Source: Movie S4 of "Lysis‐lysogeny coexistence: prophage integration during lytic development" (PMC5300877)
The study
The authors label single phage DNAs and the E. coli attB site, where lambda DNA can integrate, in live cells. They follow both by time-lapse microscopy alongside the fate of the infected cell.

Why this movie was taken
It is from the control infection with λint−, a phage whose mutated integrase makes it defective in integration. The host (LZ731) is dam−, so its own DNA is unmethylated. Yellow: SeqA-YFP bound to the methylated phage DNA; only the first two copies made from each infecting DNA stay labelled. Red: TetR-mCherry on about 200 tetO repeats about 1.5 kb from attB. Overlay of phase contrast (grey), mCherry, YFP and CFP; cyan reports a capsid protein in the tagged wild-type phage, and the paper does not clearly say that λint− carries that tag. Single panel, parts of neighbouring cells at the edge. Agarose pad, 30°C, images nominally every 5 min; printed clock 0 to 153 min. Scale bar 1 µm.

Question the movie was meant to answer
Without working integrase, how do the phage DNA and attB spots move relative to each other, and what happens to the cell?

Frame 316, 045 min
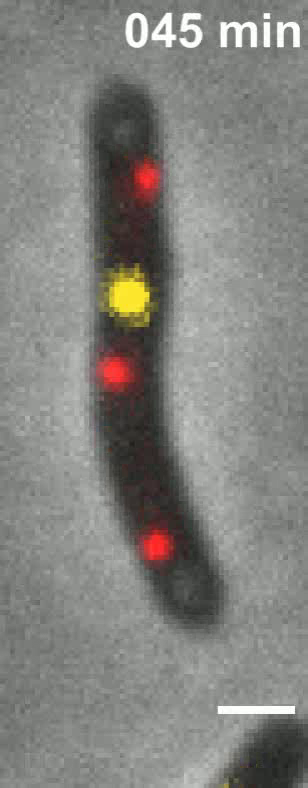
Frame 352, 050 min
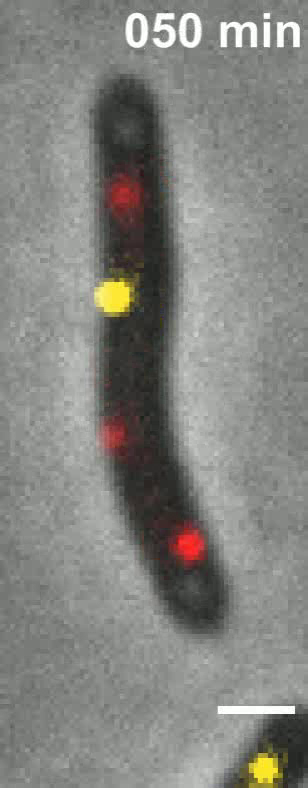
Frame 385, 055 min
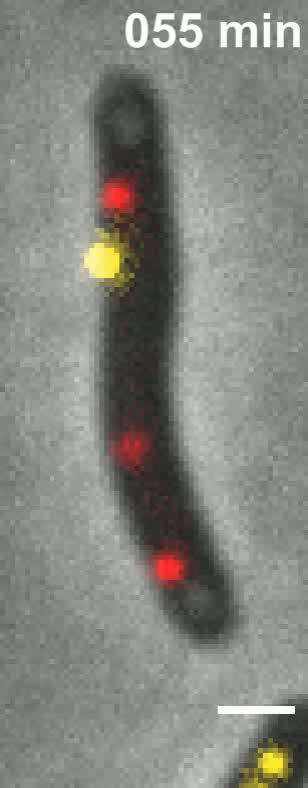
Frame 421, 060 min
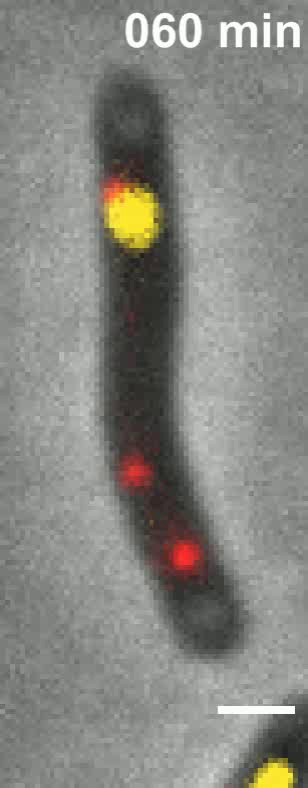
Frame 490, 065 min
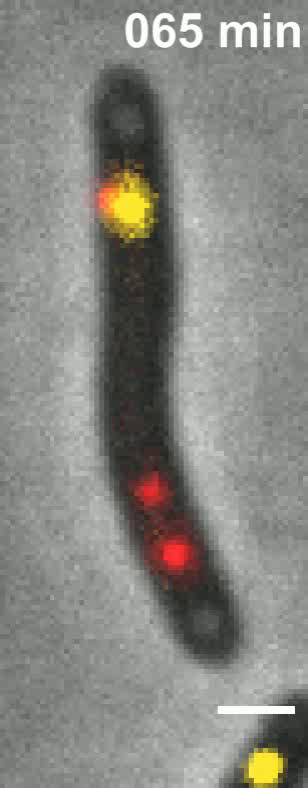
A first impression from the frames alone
Separated sister attB loci reverse their segregation and come back together. Seen: the distal attB resolves into two foci by 35 min. They reach about 2.3 µm apart at 45 min, with the inner one near midcell. The inner focus then moves toward its pole at almost every time point, and the pair closes to about 0.5-0.7 µm by 80-90 min while the cell keeps lengthening. Known: segregated E. coli sister loci jitter but normally keep their separation. Inference: a long, directed reversal suggests a force on the chromosome or its compaction, such as an expanding unlabelled phage DNA pool, nucleoid collapse, or incomplete separation of the sister chromosomes elsewhere. Expulsion of attB toward the poles has been reported in other lytic infections; reversal of an already completed sister separation is the more specific event here.

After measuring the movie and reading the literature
Sister chromosome spots drift back together before lysis
In both phage-killed bacteria where two copies of one chromosome site could be followed, the copies moved apart, came back together and stayed together until the cell burst; but 2 of 4 pairs in cells that did not burst also came back together, one of them only for a while, so the movement is not special to dying cells.

What could not be tested comes first. Cause is untested: most phage DNA and the nucleoid are invisible in these movies, and there are only two lytic cells with a resolved sister pair. The test for lytic specificity could be run on four non-lytic pairs, and 2 of 4 went against it.

The observation itself is real. In the half of the cell away from the labelled phage DNA, one attB spot splits by 35 min. The sisters are 2.31 µm apart at 45 min (one image), 1.73 at 50, and 0.51 at 85. They then reopen slightly to about 0.9 µm and stay there until 131 min. The cell keeps growing. The outer sister stays 1.1-1.5 µm from the tip while the inner one moves towards it.

In S3, the only other lytic cell with a resolved pair, two spots 1.2 µm apart at 37-42 min become one at 67 min and remain so to 127 min. The fused spot's red signal is roughly the sum of its parents. So 2 of 2 lytic pairs approach and stay close.

Against a lytic cause: the S3 neighbour, which divides and does not lyse, goes from 2.38 to 1.01 µm between 12 and 37 min, at least as fast, then reopens to 3.12 µm. Whether it is strictly uninfected is unknown; it has only faint yellow haze. The S2 left daughter drops from 1.80 to 0.83 µm and stays at 0.68-0.93 to the end. The S2 mother and right daughter do not reverse (0.29 and 0.36 µm). Also, in lytic S1 the single attB spot moves from near a pole back towards midcell, opposite to poleward pushing.

The source paper reports average poleward attB migration in lytic cells and leaves the driving force open. Fig. 2B shows this cell, and Figs 1-3 contain no sister distance. A later paper labelled all phage DNA and saw attB pushed in 108 of 179 lytic cells, with spread and squeeze classes in the others. Crowding is therefore the likeliest reading for S4, at about even odds, by inference. Ordinary sister excursions are the main rival. Loss of host transcription is possible; break repair is unlikely.

Verdict: sound measurement, weak specificity. What remains new is the approach of separated sisters in two lytic cells, held until lysis. Low interest.

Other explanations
1. Ordinary excursions of sister loci in this dam-, SeqA-YFP strain, about 35%. For: 2 of 4 non-lytic pairs. S3 neighbour 2.38 µm (12 min) to 1.01 (37), slope -0.050 µm/min, then 3.12 at 67; S2 left daughter 1.80 to 0.83 in one step, 0.68-0.93 for the remaining 15 min. Against: S2 mother and right daughter have largest falls of 0.29 and 0.36 µm; both lytic pairs stay close until lysis (2 of 2), but the S2 left pair also stays close to the end of the film.
2. Loss of the host activity that keeps sisters apart, about 9%. For: halting transcription gradually reverses nucleoid segregation (PMC12187137). S1's return towards midcell would fit. Against: in S4 the foci go poleward. Untested.
3. RecA repair pairing segregated sisters, about 3%. Known in E. coli (PMC8443446); dam- strains have more breaks (established knowledge). Against: that pairing takes about 9 min and is at midcell; here 35-40 min and polar.
4. Spot misassignment or projection, about 3%. Could affect the 45 min point, not the later series.

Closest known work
Nearest: PMC7393140 (opened). Same: lambda lytic cells, phage DNA expansion moves attB (push 108/179, spread 56/179, squeeze 15/179), attB nearer the pole as the phage cluster grows. Differs: the passages read do not describe a separated sister pair closing up.
PMC5300877 (opened, source): same movies; attB goes polar in lytic cells. Differs: no sister-to-sister distance found.
PMC12187137 (opened, passages): halted transcription reverses nucleoid segregation; chloramphenicol can fuse nearby nucleoids. Differs: drugs and plasmids, not phage.
PMC8443446 (opened, passages): segregated sister loci re-pair after a break. Differs: fast, local, midcell.
PMC6598993 (title and abstract only): sister loci coalesce after breaks in yeast.
Left as new: the sister-to-sister approach itself in 2 lytic cells, held until lysis.

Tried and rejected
Shrinkage, drift or scale change: rejected (separations are within one image; cell grows). First segmentation clipped the pale poles from 70 min and later absorbed the neighbour; those pole distances were discarded and tip distances redone for 45-85 min. The S3 neighbour row in a check had a misentered focus and wrong times; corrected in a check, foci checked by eye in a check. The zeros for the fused S3 pair in a check are my coding for one unresolved spot, not a measured distance. S1 positions after 105 min rejected (mask fails). Claims dropped: that reversal is unique to lytic cells; that attB goes poleward in every lytic cell; that the best-supported cause is shown.

